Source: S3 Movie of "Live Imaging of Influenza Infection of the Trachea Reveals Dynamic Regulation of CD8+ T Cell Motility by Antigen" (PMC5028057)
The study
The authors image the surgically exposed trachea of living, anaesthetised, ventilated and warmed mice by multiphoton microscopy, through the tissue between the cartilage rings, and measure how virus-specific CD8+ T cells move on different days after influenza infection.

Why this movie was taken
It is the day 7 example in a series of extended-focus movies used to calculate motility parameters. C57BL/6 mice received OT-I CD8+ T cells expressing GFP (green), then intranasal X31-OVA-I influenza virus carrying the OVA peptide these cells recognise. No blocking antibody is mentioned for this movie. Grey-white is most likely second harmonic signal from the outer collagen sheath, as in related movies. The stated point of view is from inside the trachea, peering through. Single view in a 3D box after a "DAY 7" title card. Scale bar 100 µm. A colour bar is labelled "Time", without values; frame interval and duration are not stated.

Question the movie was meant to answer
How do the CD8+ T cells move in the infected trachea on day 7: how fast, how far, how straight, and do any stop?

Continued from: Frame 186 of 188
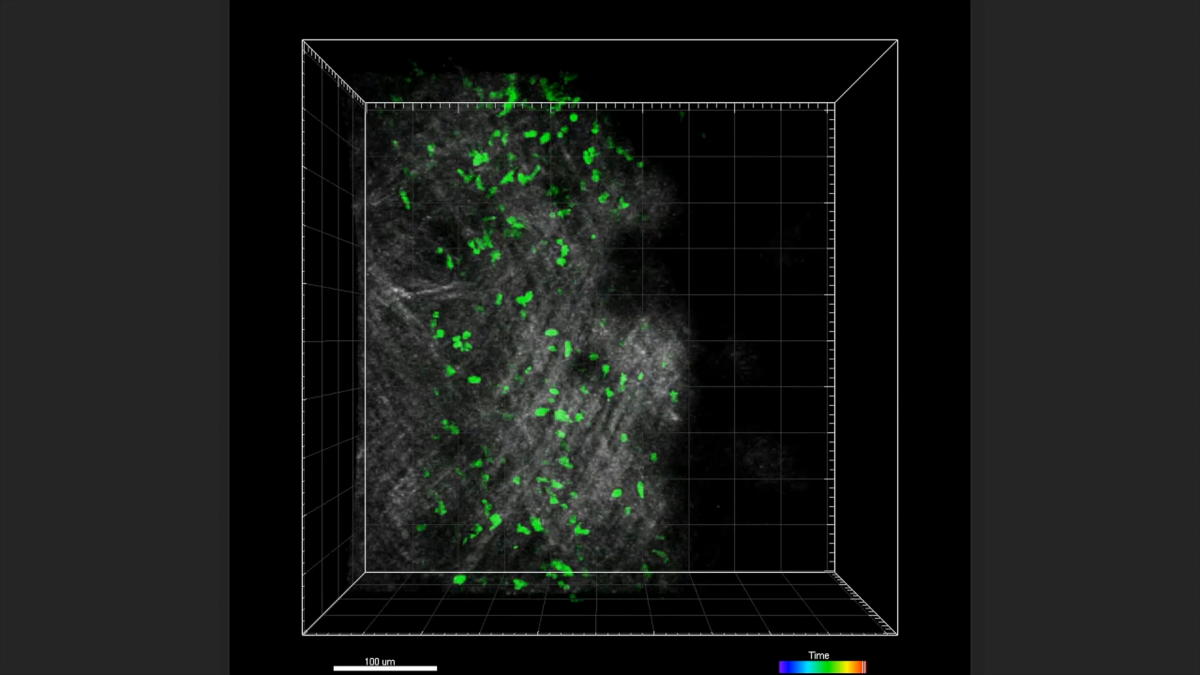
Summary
CD8+ T cells clear influenza by crawling through the airway wall and testing cells with their T cell receptors. Actin growth at the front and myosin contraction at the rear drive crawling, and peptide on MHC class I can signal them to stop. Frames 2–60 show only the title card. By frame 61, about 80 GFP-positive outlines are already spread through the tracheal wall, consistent with earlier expansion and recruitment; a side view of the same field (S9) places most of them on the luminal side of the collagen sheath. From frame 61 to 186, thirty successive time points, most cells change shape and place while the collagen drifts by only about 8 µm. One large body, possibly two cells, leaves a stationary neighbour and crawls about 40 µm by frame 87 and 70 µm more by frame 113; another cell, held at first, departs over about 45 µm. Groups form and disperse: the upper group persists past frame 139 but breaks up by 164, and the body below the dark gap separates by 186. About ten compact cells hold throughout, including one of a close pair mid-patch and one at the lower margin. Times are movie frames, because the time bar has no values.

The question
The movie answers this partly. On day 7 most OT-I cells are motile over the whole recording, yet over any short stretch (six steps) roughly a quarter or more of the outlines stay within about 10 µm, and about ten stop throughout. Net displacements of roughly 45–70 µm are visible (frames 87–113 and 139–164). Speed cannot be given without the frame interval; if it matched the 76 s shown on the day 10 movie's clock, the fastest clear traveller would average about 9 µm per minute, but that is an assumption. Paths look mixed: some are steady over tens of micrometres, others turn or pause. Straightness needs 3D tracks, because the view collapses a T cell layer several cells thick and crowding obscures identity. Arrest is the clearest result: the holding cells move only with slow tissue drift. The movie does not show why they stop. Set beside single day 8 and day 10 examples, day 7 looks more mobile: after six steps about 40% of GFP signal still overlaps its earlier position, against about 80% and 75%. One movie per day, without drift correction or matched intervals, makes this only suggestive.

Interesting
1. About ten compact cells hold while others crawl past, and one large cell leaves a neighbour that stays. They could be engaging antigen-bearing cells, caught in a tight niche, or unhealthy. I am fairly sure of the hold, unsure of the cause. Imaging a calcium or Nur77 reporter and a death marker with labelled infected cells, and blocking H-2Kb–SIINFEKL, would test it.

2. Groups of cells form, move and dissolve (frames 113–186). This could mean brief local attraction by chemokine or antigen, CXCL12 trails left by neutrophils as reported in the infected trachea (PMC5063845), or chance crowding. I am moderately sure that groups disperse, but overlap in depth could mimic contact. Comparing 3D clustering with randomised tracks, with and without CXCR3 or CXCR4 blockade, would help.

3. A cell crawls along the flank of the dark gap in the collagen (frames 139–164), and cells gather below it. The gap could be a vessel, gland or loose matrix offering a path. Confidence is low, since the sheath lies mostly deeper than the T cells and the match may be a projection. Labelling vessels and glands, then measuring 3D track angles against their borders and the nearest fibres, would test guidance.

